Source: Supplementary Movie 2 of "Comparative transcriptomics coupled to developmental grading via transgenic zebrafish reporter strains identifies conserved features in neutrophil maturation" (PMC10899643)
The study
The authors made transgenic zebrafish whose neutrophils carry reporters for lysC (a neutrophil marker) and mmp9 (a granule protein gene), to compare neutrophils with different mmp9 levels in living larvae, including near oncogene-expressing cells.

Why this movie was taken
It films an Mmp9+ neutrophil near skin cells made pre-neoplastic by human HRAS G12V driven through kita:GAL4. The larva is quadruple transgenic, anaesthetised and embedded in agarose, filmed from 102 h post fertilization. EGFP-HRAS_G12V marks the transformed cells, lysC:CFP marks neutrophils, and membrane-targeted mmp9:Citrine reports mmp9 expression. The colour key is not stated; green most likely shows the EGFP-HRAS cells, and yellow with some magenta the neutrophil (Citrine plus CFP). Single panel; each frame is a maximum projection of a confocal z-stack (2 µm steps, 40x water objective, zoom 2x), about 51 s apart. The printed clock runs from 0 to about 43 min over 51 frames. The description gives a 25 µm scale bar, but none is visible in the first and last frames.

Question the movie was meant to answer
How does an Mmp9+ neutrophil behave near transformed cells over time, in shape, position and any contact with them?

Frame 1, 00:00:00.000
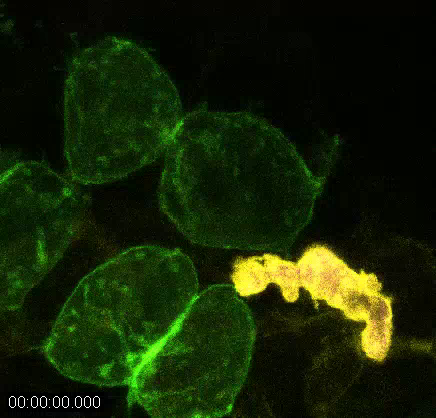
The system is larval zebrafish skin in which some cells carry oncogenic HRAS, with one neutrophil among them. The kita driver is active in melanocytes and a subset of mucus-secreting skin cells [PMC3001901], so these are probably one or both types. HRAS G12V is locked in its active, GTP-bound state and signals for growth from the plasma membrane, where its lipid-modified tail anchors it. EGFP-HRAS accordingly outlines at least five large, rounded cells, some bearing fine membrane spikes, and also marks internal spots and folds, probably endosomal or Golgi membranes. Two transformed cells share an especially bright border, as expected where two labelled membranes press together. The dark gaps are not empty: faint Citrine-like outlines beside the neutrophil probably belong to neighbours without the HRAS transgene.

The neutrophil strongly expresses both lysC:CFP and mmp9:Citrine. Citrine reports mmp9 expression and outlines the cell; it does not show Mmp9 protein being released. Neutrophils in other settings crawl by pushing out actin-rich protrusions and contracting the rear, and HRAS-transformed cells attract them, with hydrogen peroxide as a key signal [PMC3001901]. The movie asks whether this one lingers, touches or leaves.

At the start the neutrophil is stretched out, bent and knobbly, with blunt side lobes, a shape suggesting active, confined crawling. One end reaches the gap between two transformed cells and overlaps the edge of one, although a projection cannot prove contact. Its direction of travel is not yet known.

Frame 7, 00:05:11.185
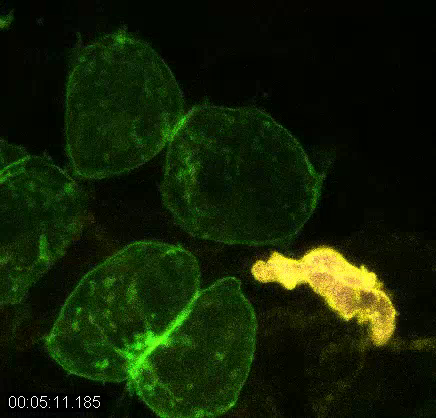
The neutrophil probes one transformed cell and then lets go while its body stays put, so this is a local reach rather than migration. Between about 1:43 and 3:27 its near end spreads into a ragged, broad lobe that overlaps the tip of the lower-right HRAS cell. It then withdraws faster than it advanced, and by 5:11 that end is a narrow knob with a clear gap to the cell. Probably actin polymerisation drove the lobe out and myosin contraction pulled it in. The opposite end also shortens slightly, so the whole cell is more compact.

The HRAS cell's rounded tip is now drawn into a small peak facing the departing neutrophil. That strengthens the case for real contact, since brief adhesion could have tugged the membrane, although the HRAS cell could also have protruded itself. EGFP-HRAS brightens in spots and folds beside the border shared by the two transformed cells, perhaps through membrane trafficking or a focus shift. Neither transformed cell is visibly damaged or engulfed.

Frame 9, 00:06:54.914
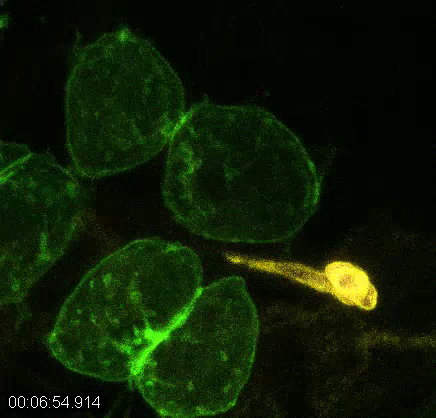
The neutrophil switches from a broad, knobbly crawling shape to a rounded body with one long, slender process, and so returns to the transformed cells rather than leaving, as "departing" in my last note implied. By 6:03 its near end has pulled back to a short spike and its outline is smoother. In the next 52 seconds it sends the process into the gap between the upper and lower HRAS cells, past the 5:11 position. Because the tip itself advances, this is not just a tail left by a moving body.

The far end retracts as the body rounds up. Probably myosin contraction tightens the cortex while actin, perhaps helped by internal pressure, drives extension at one site. The much smaller projected area probably reflects cell thickening or movement out of the stack, not volume loss.

The tip overlaps neither HRAS cell, so contact is not shown. The lower-right cell's peak softens into a shoulder, compatible with relaxation after a tug.

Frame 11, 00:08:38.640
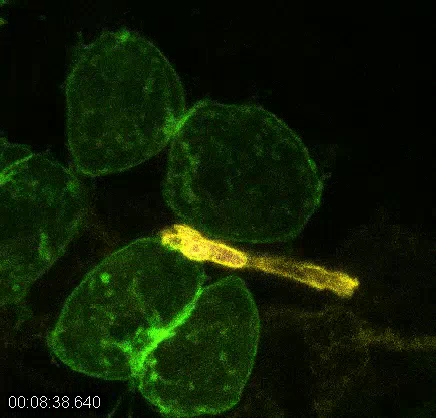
The neutrophil is now moving between the transformed cells, following its slender process with the rest of the cell. The process acts as a leading edge: by 7:46 its tip has advanced quickly to overlap the upper margin of the lower-left HRAS cell, then it slows and broadens into a ruffled front by 8:38. Meanwhile the rear bulb shrinks and disappears, leaving a flatter, dimmer tail whose end has moved forward much less than the tip.

The narrow waist stays almost fixed beside the HRAS cells while the front fills out, so contents probably pass through a tight spot, pushed by rear myosin contraction as actin extends the front. The nucleus, usually lobed and deformable in neutrophils, may be squeezing through too, but it is unlabelled. Alternatively, the waist marks a step in depth.

The front lies against or over the lower-left cell and close to the upper one, making contact likely but unproven in projection. Both HRAS cells keep their outlines, with no visible damage or engulfment.

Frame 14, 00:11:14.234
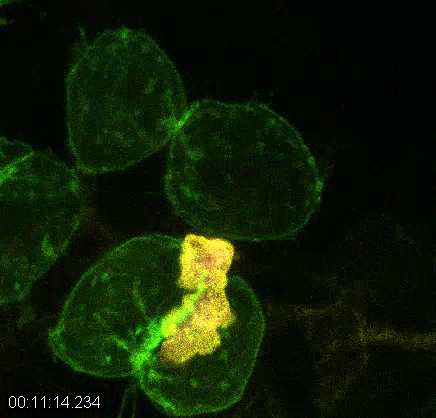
The neutrophil abandons its path between the upper and lower HRAS cells and turns sharply onto the lower pair. Until 9:30 its old front still edges forward while the tail shortens. By 10:22 the body has gathered in the gap, the old front is reduced to a finger, and new lobes point toward the pair's shared border. By 11:14 finger and tail are gone, and the new front has advanced about half the cell's present length in 52 seconds, spreading mainly over the lower-right cell.

Neutrophils elsewhere often steer by letting one protrusion outcompete another; actin growth probably shifted to the new lobes while myosin drew in the losers. The complete tail withdrawal supports the rear contraction I proposed. A local cue or simply an easier path along the junction could explain the choice.

The broad, ragged overlap makes close contact more likely. The HRAS border remains visible and undisplaced, arguing against the neutrophil having wedged the pair apart, but the projection cannot show whether it lies above or below them. Neither cell is visibly damaged or engulfed.

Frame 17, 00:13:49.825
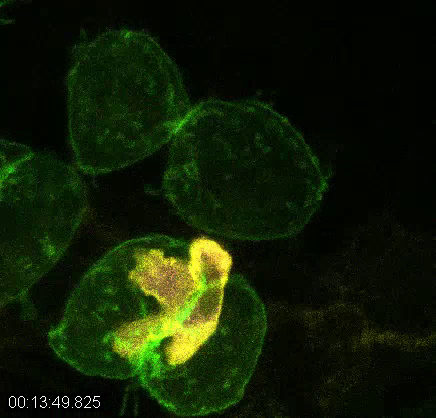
The neutrophil stops advancing along the junction and spreads sideways across it, so it now straddles both lower HRAS cells. Its front over the lower-right cell creeps forward until 12:57, then draws back slightly as that side loses its ragged lobes and becomes smooth. Meanwhile, a small bulge across the border at 12:06 grows into ragged lobes, and by 13:49 two broad arms reach over the lower-left cell. The rear narrows but remains in the gap below the upper cell, making this more surface exploration than travel.

Actin growth has probably shifted to the new side while contraction smooths the old one. The arms lack the strong Citrine rim seen around the rear and old front, where membrane is probably viewed edge-on, suggesting thin sheets. Such spreading favours close contact over a passing overlap.

The HRAS border still runs through the neutrophil's outline without obvious displacement, so crawling over or under the pair fits better than prying it apart. Neither cell appears engulfed.

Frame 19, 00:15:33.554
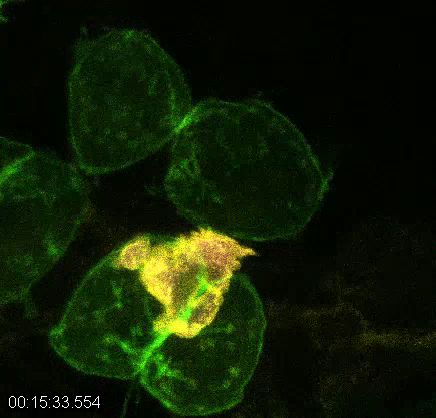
The neutrophil reverses its polarity: the end in the gap below the upper HRAS cell, which I had been calling the rear, becomes a new front. By 14:41 the lobe over the lower-right cell has pulled back and smoothed, and the lower arm over the lower-left cell has shortened. Meanwhile the upper arm reaches that cell's outer margin, where it then stalls, and a small lobe buds into the gap. By 15:33 this bud has widened into a ragged sheet with a pointed tip, lying along the upper cell's edge, while the lower arm is almost gone.

Probably Rac-driven actin growth has moved to the gap side and RhoA–myosin contraction to the junction side, a switch neutrophils elsewhere can make without turning the whole cell.

Withdrawal uncovers a continuous, bright HRAS border, further evidence against prying apart. EGFP-HRAS strands beside it are clearer, either newly exposed or from membrane remodelling. The transformed cells keep their outlines, so the contact remains exploratory.

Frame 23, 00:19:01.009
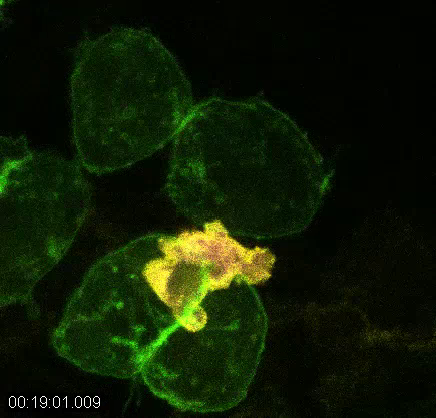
The neutrophil keeps its foothold on the lower HRAS pair while testing new directions from the gap beneath the upper cell, so its reversal is slower than my last note implied. By 16:25 a flat arm has shot out between the upper and lower-left cells, while the side over the lower-right cell has collapsed to a round knob at the pair's border. That arm shrinks away over the next two and a half minutes. The pointed tip hardly advances until, between 18:09 and 19:01, a broad lobe bursts out along the lower-right cell's upper margin.

Protrusions probably compete for a limited actin-building machinery, the new lobe growing as the losing arm retracts. The knob barely moves, suggesting adhesion or trapping at the junction. CFP is strongest in the gap-side body and weak in an oval beside the border. This oval has been clear since 14:41 and keeps a sharp, rounded outline while the protrusions around it change, so it may be the unlabelled nucleus, though a thin region is also possible. The HRAS cells remain intact.

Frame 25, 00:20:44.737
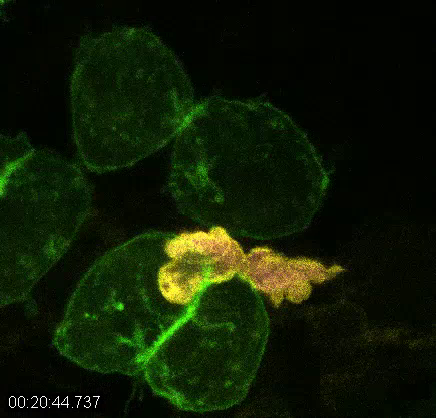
The neutrophil commits to the new lobe and starts to leave the lower HRAS pair, heading out between the lower-right and upper cells. Its front advances at a steady pace over both intervals, passing the lower-right cell's edge with ragged side lobes, and by 20:44 it narrows to a pointed tip. CFP is now strong there, so cytoplasm has followed through the waist at that cell's upper shoulder and this is more than a membrane probe.

The rear gives way in sequence: the knob withdraws to the shared border by 19:52, then that end pulls up off the junction and rounds into a smooth lobe over the lower-left cell. Actin growth probably leads while myosin contraction releases the rear, so any adhesion or trapping of the knob was short-lived. The CFP-poor oval shrinks and blurs as the rear gathers. A thin region filling with cytoplasm would do this, but so would cytoplasm folding over a nucleus, so its identity stays open.

The exposed HRAS border is continuous, perhaps slightly bent where the knob sat, and neither cell looks damaged.

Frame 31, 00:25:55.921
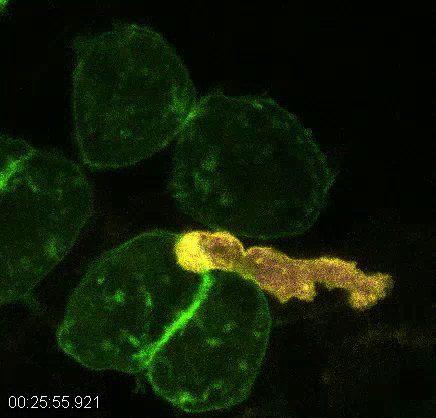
The neutrophil stalls halfway out of the gap, then resumes its exit in a burst, so its departure was less settled than my last note implied. Until 24:12 the front tip gains almost no ground, but the forward body broadens beyond the waist while the rear lobe over the lower-left HRAS cell slowly shrinks, so contents are probably still passing forward. By 25:04 a slender arm with a hooked tip shoots out past the lower-right cell, and it lengthens further by 25:55. The rear's outer edge barely moves in the first of these intervals and pulls in clearly only in the second, leaving a compact cap at the top of the pair's border.

The front burst therefore starts before most of the rear lets go. Probably the actin-driven front, fed by material pushed through the waist, advanced first and myosin contraction then drew in the rear. The cap is rich in membrane Citrine with relatively little CFP, perhaps because retracting membrane is folding up there, although its near-saturated signal makes that comparison uncertain. A dim oval between cap and waist could be a nucleus waiting to squeeze through.

The uncovered HRAS border is continuous and gently curved, and neither cell looks damaged or engulfed.

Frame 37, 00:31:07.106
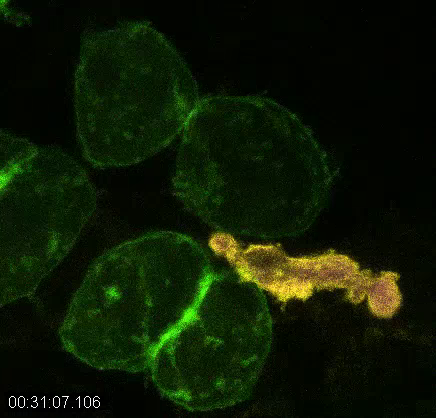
The neutrophil pulls its rear off the HRAS pair's junction while its front gains little ground, so it is freeing its tail rather than travelling. The CFP-poor oval crosses the narrow waist between 25:55 and 26:47, then stays just ahead of it. That passage as a distinct, rounded body favours a nucleus squeezed through the gap over a thin region, though it remains unlabelled.

With the bulk through, the rear shrinks steadily from a broad cap to a small knob on a thin stalk. At 29:23 a short point still reaches back toward the lower-left cell; it is gone by 30:15, as expected if myosin contraction broke a small adhesion there.

The front arm barely advances, and from 29:23 its end rounds into a CFP-rich bulb behind a narrow neck. Cytoplasm probably flowed forward, but the front may have met an obstacle or lost its drive.

The uncovered HRAS border remains continuous, with no visible damage or engulfment.

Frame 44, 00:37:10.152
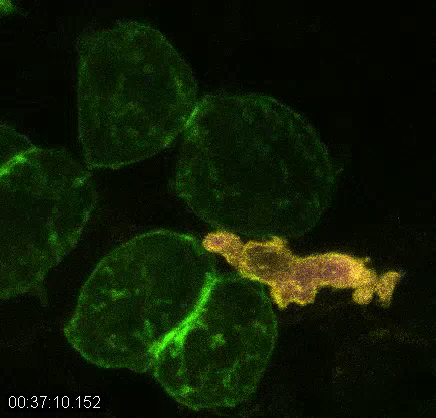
The neutrophil stalls just outside the HRAS pair with its rear knob still over the lower-left cell's edge, so the tail release I described at 31:07 did not finish. From 31:07 to 34:34 its front bulb steadily shrinks while the CFP-rich mid-body broadens, so cytoplasm probably drains back from the front. By 37:10 only a thin, flared tip remains, extended again to about its starting reach. The flat lobe beside the lower-right cell fills with CFP, yet gains little ground.

The rear knob persists and later elongates back over the edge of the lower-left cell, with a thicker stalk. In other live imaging, leukocytes leaving HRAS-transformed cells often stay linked to them by tethers [PMC3001901]; here the link, if it is one, is made by the neutrophil's own knob. No single front dominates, perhaps because adhesion holds the rear or actin growth is split among weak protrusions.

The CFP-poor oval stays beside the waist as a distinct, Citrine-rimmed body. That stability favours a nucleus, although a large vacuole is possible. Internal EGFP-HRAS spots and strands become more prominent in the lower-right cell, through trafficking or a focus shift, but the transformed cells remain intact.

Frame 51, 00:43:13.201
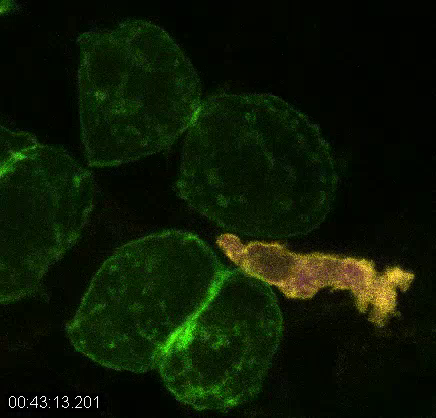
The neutrophil settles on one front and finally lets its rear slip, though it has still not left the HRAS cells when the movie ends. Until 38:53 it hardly changes beyond a slightly longer rear knob. By 39:45 the thin outer tip starts to broaden, and it fills into a ragged, many-lobed front by 43:13. The knob holds at the lower-left cell's edge through 41:29, then shortens and pulls clear within 52 seconds. The lobe beside the lower-right cell has meanwhile become smooth and shallow.

Probably actin growth gathers at the outer front while myosin contraction frees the rear; because the front spread first, it may have provided the grip. CFP is weaker in this front than in the body just behind it but is clearly present, so cytoplasm has already entered and this is not a membrane sheet alone. The nucleus-like oval barely moves, so the bulk has not followed.

EGFP-HRAS spots and strands stay prominent in the lower-right cell without a further large change. Over 43 minutes the neutrophil repeatedly explores these cells, with no visible killing or engulfment.

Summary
An Mmp9+ neutrophil explores a small group of HRAS G12V skin cells by extending, swapping and withdrawing protrusions, probably through actin growth at the front and myosin contraction at the rear. It probes the lower-right transformed cell (about 1:43–3:27), lets go, rounds up, then sends a slender process between the upper and lower cells (6:54) and follows it through a narrow waist (8:38). From 10:22 it turns onto the lower pair, spreading over the lower-right cell (11:14) and then across both (13:49). Its polarity then shifts toward the gap (15:33), and after rival protrusions compete, one lobe leads it back out (19:01–25:55), with the front bursting forward before most of the rear lets go. A nucleus-like oval clears the waist by 26:47, but a rear knob still overlaps the lower-left cell until after 41:29. By 43:13 the neutrophil lies beside the cells, close to where it started. The transformed cells keep continuous outlines, while their internal EGFP-HRAS membranes rearrange.

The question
The movie answers this partly. Shape and position are clear: the neutrophil changes from knobbly (0:00) to slender (8:38), broadly spread (13:49–15:33) and elongated again (25:55, 43:13), entering and leaving by the same gap. Most of its projected area lies over the lower pair for about nine minutes (11:14–19:52) and more than a third until 24:12; it then withdraws slowly without fully leaving. Contact is likely, given the early probe, the broad overlap at 11:14–19:01 and the persistent rear knob, but a maximum projection cannot prove it. No killing or engulfment is visible, although neutrophils elsewhere have been filmed gliding over such cells and engulfing pieces of them [PMC3001901]. One neutrophil, with no Mmp9-low cell or normal skin for comparison, cannot show whether Mmp9 or HRAS causes this behaviour, and the reporter does not show Mmp9 release.

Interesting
First, a CFP-poor oval is sharp over the pair (14:41–19:01), blurs, reappears behind the waist (25:55), passes it by 26:47, then stays a distinct body. It may be the nucleus, whose passage could limit exit. I am moderately confident of its identity, less of its role, because the oval is lost to view in between. A nuclear label with a myosin inhibitor would test both.

Second, the retracting cap (25:55) is rich in Citrine with relatively little CFP, whereas the final front (43:13) holds both. The cap may be folded membrane left as cytoplasm moves forward. Confidence is low: the cap is near saturation, and the Citrine-dominated signal fades by almost half over the movie while the CFP-associated signal fades less, so late regions look relatively CFP-rich. A second membrane dye, volumetric imaging and bleaching controls would help.

Third, internal EGFP-HRAS membranes change differently in the two lower cells: spots and strands become more prominent in the lower-right cell after about 26 minutes and level off near 36, while those in the lower-left cell slowly decline. This may be ongoing trafficking or junction remodelling independent of the neutrophil; focus changes could contribute. Confidence is low. Endosome and junction markers, with and without neutrophils, would test it.

